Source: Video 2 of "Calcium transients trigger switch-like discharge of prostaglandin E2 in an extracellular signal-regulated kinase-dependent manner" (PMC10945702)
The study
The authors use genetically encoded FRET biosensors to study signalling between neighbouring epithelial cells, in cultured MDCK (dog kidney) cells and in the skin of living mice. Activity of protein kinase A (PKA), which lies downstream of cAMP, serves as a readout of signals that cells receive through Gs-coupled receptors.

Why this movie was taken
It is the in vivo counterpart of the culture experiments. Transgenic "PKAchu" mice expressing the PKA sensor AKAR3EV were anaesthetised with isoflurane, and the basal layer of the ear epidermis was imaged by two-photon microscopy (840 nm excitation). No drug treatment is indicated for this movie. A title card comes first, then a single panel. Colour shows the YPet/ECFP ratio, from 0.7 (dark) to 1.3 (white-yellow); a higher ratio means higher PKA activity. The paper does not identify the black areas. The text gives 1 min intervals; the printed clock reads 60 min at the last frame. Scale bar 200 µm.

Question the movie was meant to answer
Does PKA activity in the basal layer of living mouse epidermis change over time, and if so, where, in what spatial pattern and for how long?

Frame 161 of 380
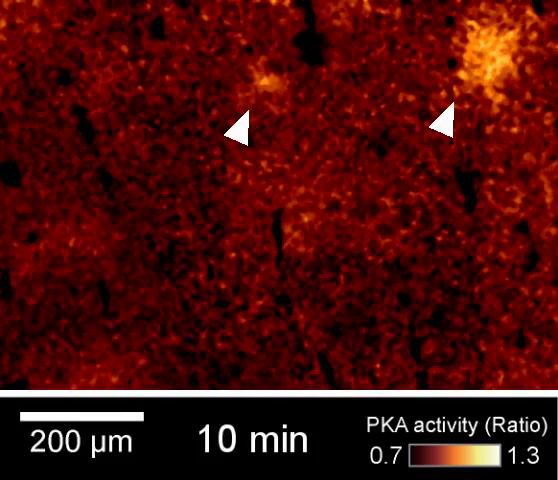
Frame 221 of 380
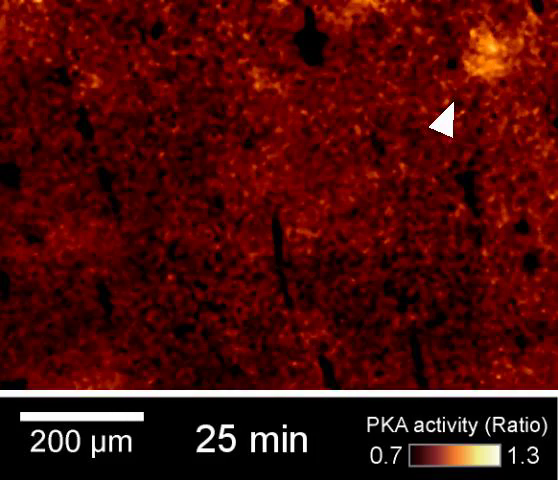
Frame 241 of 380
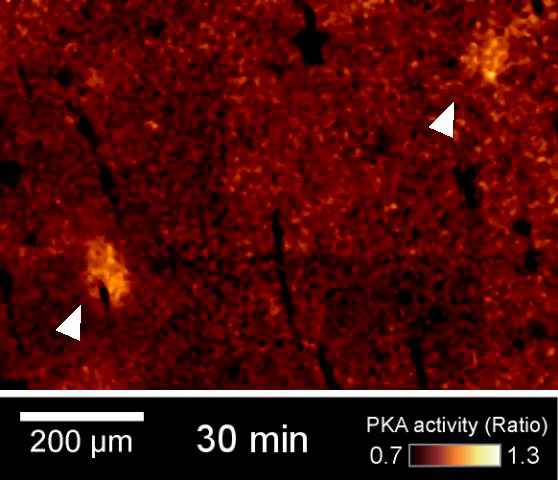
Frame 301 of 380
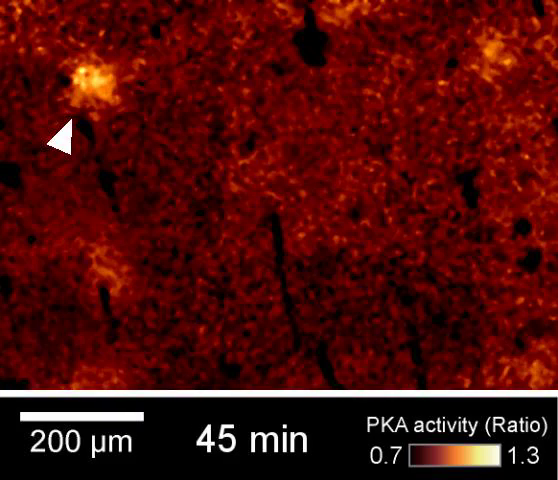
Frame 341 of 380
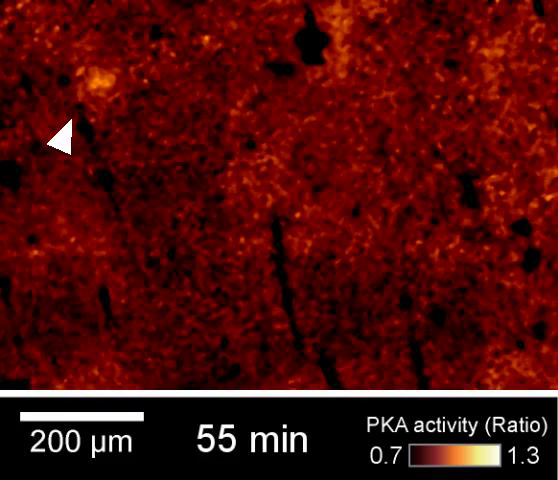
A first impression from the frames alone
A faint few-cell PKA focus precedes a large response at the same site by about 20 min. Seen: a few cells at this site are slightly raised at 25 min and remain so at 30 and 35. A 30–45 µm core stands there at 40 min and a 75–80 µm patch at 45 min. Known: a small ligand such as PGE2 crosses these distances in seconds, so diffusion alone does not explain the delay. Inference: the site may be primed by weak or repeated release, a slow ERK wave, or a stressed or dying cell, before a larger release crosses a threshold. If so, a coming event would be marked in advance. One clear site, 5 min sampling and a weak early signal limit confidence.

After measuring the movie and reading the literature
Weak skin signal before one larger burst
At one spot in living mouse ear skin a small patch of cells showed raised PKA activity 15–20 minutes before a larger burst centred on the same place, but the spot was already brighter than its surroundings from the start and only one of the three bursts in this movie that could be tested showed this.

In the basal skin layer, a burst of PKA activity in a patch of cells is thought to report prostaglandin discharged by one cell. The first reader noticed that the burst peaking at 45 min seemed announced by a faint focus at 25–35 min.

The tests that would settle this cannot be run here: 1 min data, alignment on many onsets, and calcium or ERK at the site. What can be counted is limited. Of five bursts in the movie, three have enough earlier frames, and one of those three shows the forerunner.

At that one site the signal is partly confirmed. The image is stable to 0.3 px. A 10 µm disc stands .116, .103 and .077 above its surroundings at 25, 30 and 35 min, then .167 and .283 at 40 and 45. Against event-free background the rise has z 4.2, 3.4 and 1.95, so the last point is weak. The centre agrees with the later burst to about one cell.

Several measurements go against a new focus. The site was already raised by .049 at 0–20 min. Its centre at 0 min and its pattern at 5 min already resembled the later core. Somewhere in the background a larger rise occurs in each window tested. The pattern match at 35 min is no better than background allows. The amplitude fades before the burst. Spots passing a similar threshold elsewhere had no sequel.

In the second skin movie two of four testable bursts have a mild earlier excess and two none, and that movie is smoothed in time. In MDCK cells the mean PKA trace is flat until minutes before onset while ERK climbs slowly (Fig 6D); one such movie, judged by eye, agrees.

Fig 2, the figure of this experiment, shows one time point and one short example, with no history of a site before onset. The nearest known result is the same laboratory's earlier finding that ERK bursts in mouse ear often emerge repeatedly from one spot, about half within 50 µm of a follicle. This site is 47 µm from one. What is left as new is a weak-then-strong pair in PKA, at one site.

Seen: weak activity at one spot, then a strong burst there. Untested: whether one causes the other, and whether prostaglandin, calcium or ERK is involved at this site. Recurrent activity at one spot (about 40%) and standing brightness plus fluctuation (about 35%) are close; causal priming is less likely (about 12%).

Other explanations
1. Standing local brightness plus fluctuation, picked with hindsight: about 35%. For: +.049 at 0–20 min, z 3.8; 0 min centre and 5 min pattern already resemble the later core; background somewhere exceeds the site's rise in every window tested; the site lies next to a bright ECFP patch. Against: 25–30 min values are extreme for a given location (z 4.2, 3.4), and the location is where the burst then arose.
2. Causal priming (weak sustained release, stressed or dying cell, slow ERK rise): about 12%. For: raised through 25–35 min, then growing from 35 to 45 min. Against: 2 of 3 testable events in this movie lack it, 2 of 4 in the other skin movie lack it; mean MDCK PKA (67 samples) is flat until minutes before onset while ERK climbs (Fig 6D). No ERK, Ca2+ or death readout here, and an ERK rise alone would not raise PKA.
3. Focus or depth change near the follicle, or compression: about 13%. Lateral drift is at most 0.3 px and frames are cleanly held, but ECFP is shown once, so depth is unchecked. Smoothing leaking the burst back to 25 min is unlikely: the lower-left event jumps .018 to .196 in one step, though lag-1 correlation of fine detail is .21–.44.

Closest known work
Nearest: PMC4337632 (Hiratsuka 2015, passages opened). Same tissue; ERK bursts start from a few cells, are clustered, often emerge repeatedly from the same spot (three from one spot, Fig 4D), about 50% within 50 µm of follicles. Left as new: the reporter (PKA not ERK) and a weak-then-strong pair at one site, n = 1.
PMC10945702 (source, opened): same RSPA; ERK as permissive gate in MDCK; no weak PKA forerunner in the text or figures read.
PMC5919969 (passages opened): basal Ca2+ spikes in mouse ear, several times in the same cells, seconds timescale; Ca2+ not PKA.
PMC11496778 (passages opened): single-cell PGE2 discharge in HeLa and MDCK; no precursor in the passages read.
PMC10140546 (search abstract only): local Ca2+ signalling in mouse basal epidermis.

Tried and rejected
Drift, splices and display scaling: not supported. Temporal smoothing: weaker in the main movie (lag-1 .21–.44) than in Fig 6 video 2 (about .72), so ramps there were discounted. First background test missed the lower-left event through a wrong coordinate; redone with correct exclusions. Forerunner as a general rule: not supported, 1 of 3 testable here. The upper-right and centre events have only two earlier frames and cannot test it; the centre has a raised spot at 5 min (top 0.6% of background), the upper-right does not stand out (9.3%). As a predictor: a two-frame threshold also flagged spots with no large event after, e.g. (301,199) at 0–5 min and (449,106) at 20–25 min; some others lie near the field edge.

